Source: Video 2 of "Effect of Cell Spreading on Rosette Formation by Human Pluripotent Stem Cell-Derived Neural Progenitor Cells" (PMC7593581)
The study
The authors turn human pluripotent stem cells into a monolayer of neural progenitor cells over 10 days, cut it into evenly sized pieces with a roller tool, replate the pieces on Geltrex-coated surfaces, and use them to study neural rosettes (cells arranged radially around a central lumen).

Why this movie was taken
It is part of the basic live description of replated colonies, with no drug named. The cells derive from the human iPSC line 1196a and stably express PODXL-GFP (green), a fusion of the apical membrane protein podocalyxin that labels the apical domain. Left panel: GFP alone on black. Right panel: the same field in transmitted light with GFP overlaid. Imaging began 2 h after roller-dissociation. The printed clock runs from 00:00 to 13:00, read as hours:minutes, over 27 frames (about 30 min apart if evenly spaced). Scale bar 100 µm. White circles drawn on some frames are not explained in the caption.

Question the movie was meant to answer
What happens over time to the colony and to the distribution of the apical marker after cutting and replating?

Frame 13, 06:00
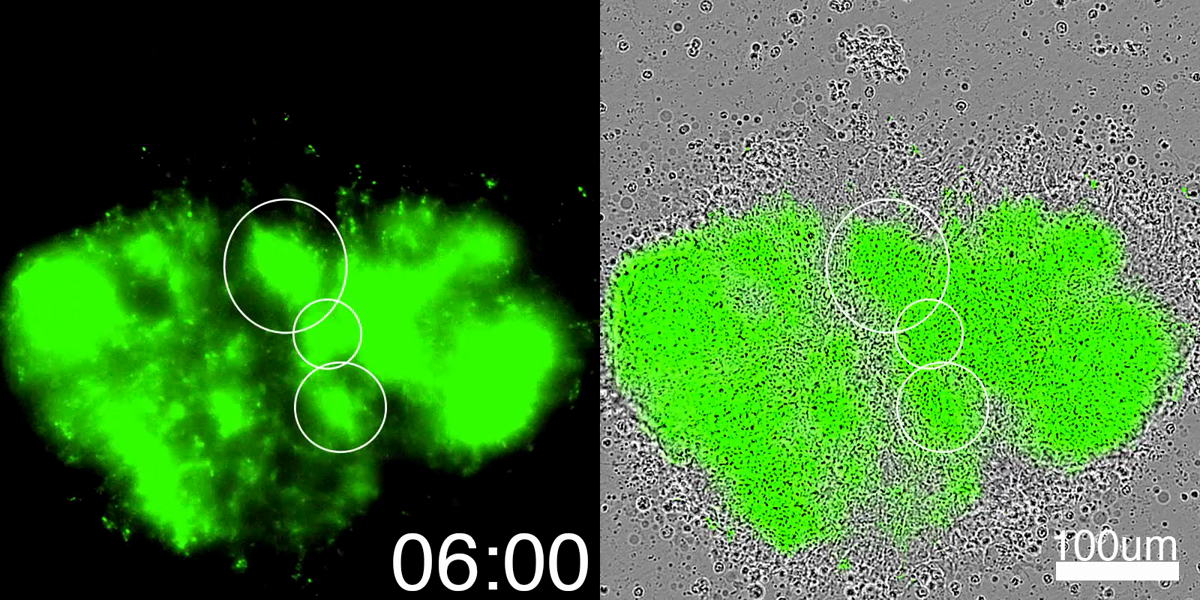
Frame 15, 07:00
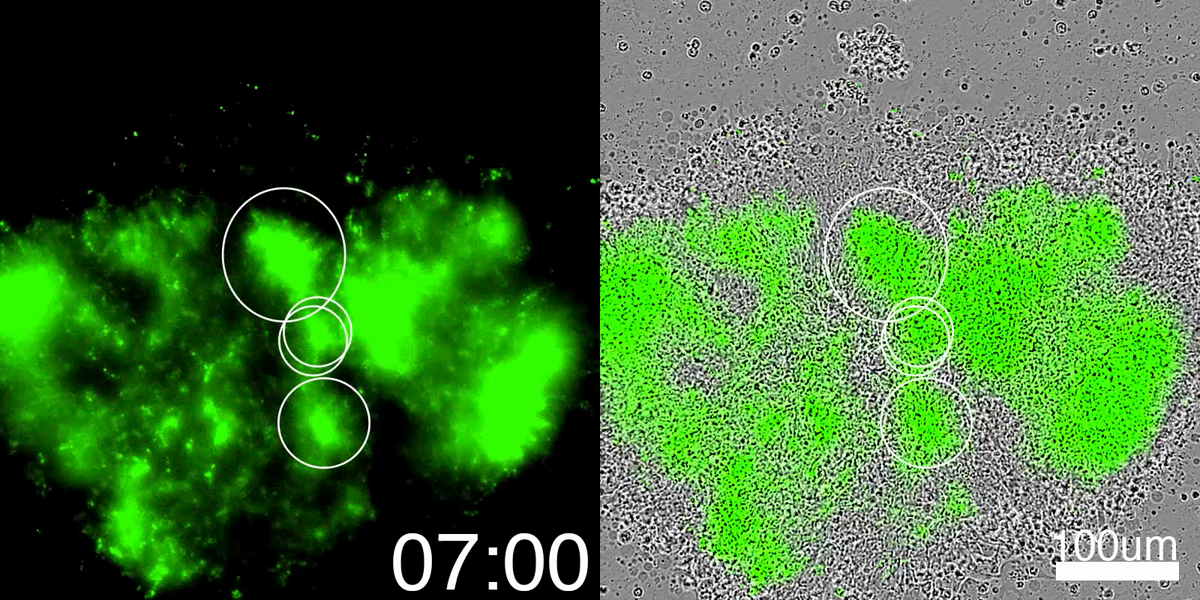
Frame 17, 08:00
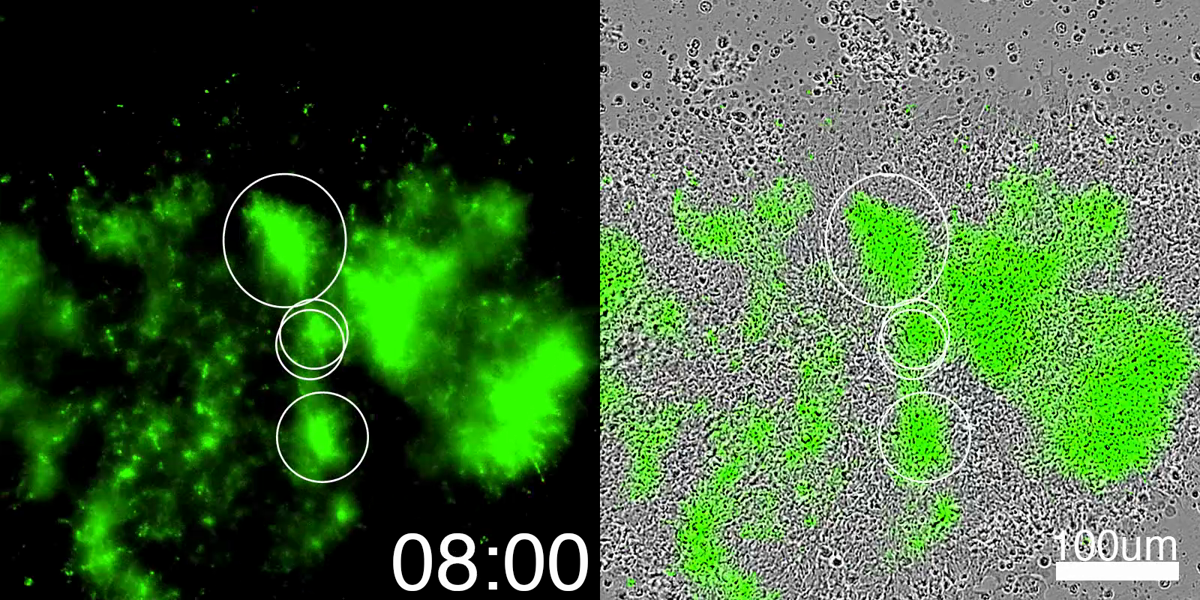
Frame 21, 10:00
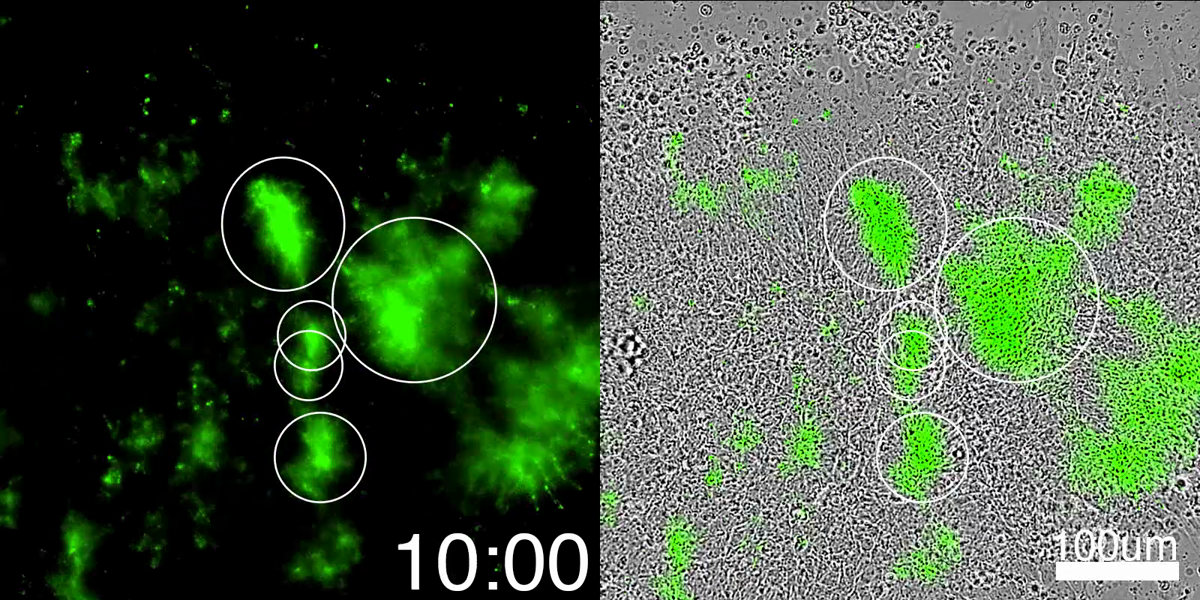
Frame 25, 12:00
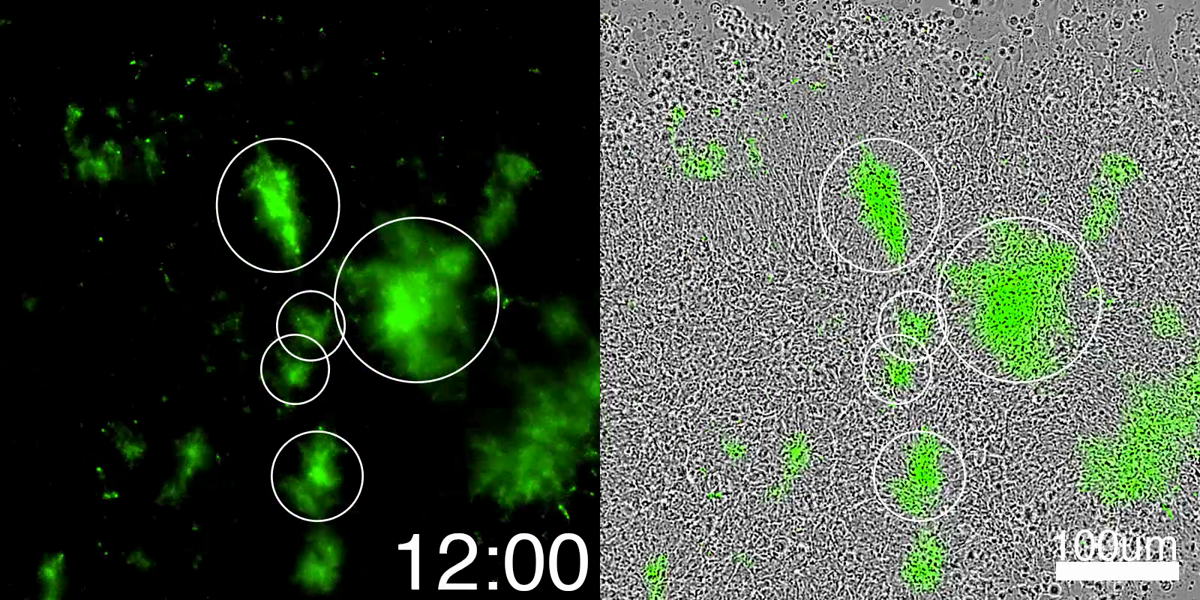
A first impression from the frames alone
Most lasting apical domains form a single file along one old border, like a ridge broken into beads. The three sites circled first, plus the uncircled patch beyond the lower one, lie nearly on one line across the colony. That line is the band-facing border of the bright mass at 04:30-05:30. At the end neighbouring sites are roughly 75-110 µm apart by eye. Independent local retention gives no reason for a line. Inference: the border was a fold or crease where apical surfaces faced each other. Such a fold could protect junctions and apical membrane, then break into separate rosette precursors. The domains would then inherit their positions from how the cut piece folded. Remnants of a thick ridge are the plain alternative.

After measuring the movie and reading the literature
Bright apical mass splits into roughly aligned pieces
In one replated colony of human neural progenitors, three of the six lasting bright pieces traced to a large patch of apical marker came from its left margin and so lie roughly in a row, but the row is no straighter than chance allows and no fold could be seen or tested.

The claim is that lasting apical domains in this colony lie in a row because a folded border beaded into rosette precursors. The tests it needs, depth stacks, a junction marker, unclipped signal and further colonies, cannot be run here. Green is clipped until about 06:00 and the overlay hides the tissue in transmitted light. The fold is therefore untested, and what can be measured gives it little support.

Several measurements go against the claim. The row is not unusually straight: random layouts of as many strong patches contain an equally straight foursome in 42-81% of runs. The uncircled patch lies about 70 µm outside the bright mass by 06:00, so it is not a bead of that border. Of six pieces traced back to the right-hand mass, three are on the row and three are not, and the off-line core lobe keeps more signal at 13:00 (39%) than the whole chain (30%). The early margin is itself not very straight. The row does not repeat in 0 of 3 other movies opened... that is, none of the three shows it, though none is a true replicate. In Movie 1 a bright linear edge shrinks into patches while the circled domains lie elsewhere.

Some of it is real. The upper, middle and lower circled sites stay within 4-7 µm of a line from 06:30 to 13:00 while their gaps widen from about 64 to 113-123 µm. All three were 6-20 µm from the left margin of the mass, where random points within it lie at a median of 45 µm (P=0.012, a test devised afterwards on sites already chosen). The outer two had detached by 06:00, the middle followed by about 07:00 and itself split near 10:00. A faint strand joins two of them for some hours.

The plain account is that a wide apical mass breaks up as the colony spreads, and pieces shed from one margin lie along it. That spreading is the cause is inferred. Movie 7, under LPA, shows a bright crescent break up without leaving a lasting row.

The paper already reports foci arising from uniform apical signal and progressive fission at the centre of this movie from 9:00 to 11:00, and Fig 3C shows the row without comment. What remains new is small: in this single colony, separation along one margin begins about three hours earlier.

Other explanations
1. Fold or crease with facing apical surfaces that beads into rosette precursors: about 10%. For: strand, elongated upper domain, 3 of 3 near the margin. Against: no crease visible (the overlay would hide one); the visible waist lies right of this border; the linear edge in Movie 1 did not become its circled domains; half the traced pieces are off the line. Not excluded.
2. Chance row: about 10% as whole explanation. For: simulations. Against: three sites came from one margin.
3. Thickness or defocus, pieces being the last thick spots: about 5% alone, probably contributing. For: blurred left end early. Against: later foci look sharp with radiating strands; PODXL-GFP foci match antibody staining in another colony.
4. Display threshold: clipping sets when pieces appear separate; affects timing, not late positions.

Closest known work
PMC7593581 (source; passages and figures opened) is nearest: same colony, same foci, fission of the middle site. Left as new: that three pieces, the middle one included, came off one margin from about 06:00, three hours before the cited interval, in 1 of 1 colony.
PMC6205811 (passages opened): tissue size and shape set rosette number on micropatterns. Same theme of starting form; no fold or break-up of an existing apical mass in the passages returned.
PMC10806250 (passages opened): iPSC-derived rosettes and collective cell behaviour; nothing on fission or folds in the passages returned.
PMC11620743 (abstract only): splitting of the secondary neural tube in human embryos; distant analogy.
Searches on fission, folds and lumen splitting gave nothing closer.

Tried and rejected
- Alignment as evidence in itself: two random-layout nulls, neither unusual.
- First border-straightness fit spoiled by notches (RMS 23-27 µm); remeasured on the mass outline (18-21 µm), which does not show a clean straight border.
- Back-tracking the patch: two search radii gave different positions at 06:00; both outside the mass. Positions before 05:30 not trusted.
- Crease in transmitted light: blue channel tried, mass opaque.
- Drift: mostly a few pixels per frame; some larger steps, unreliable once cells enter the reference patch. Relative positions within a frame are unaffected; the margin test compares adjacent frames 12 and 13.
- Not possible here: z-stacks, ZO-1, unclipped data, a second untreated PODXL-GFP colony.
- Script at a check crashed; rerun as a check.

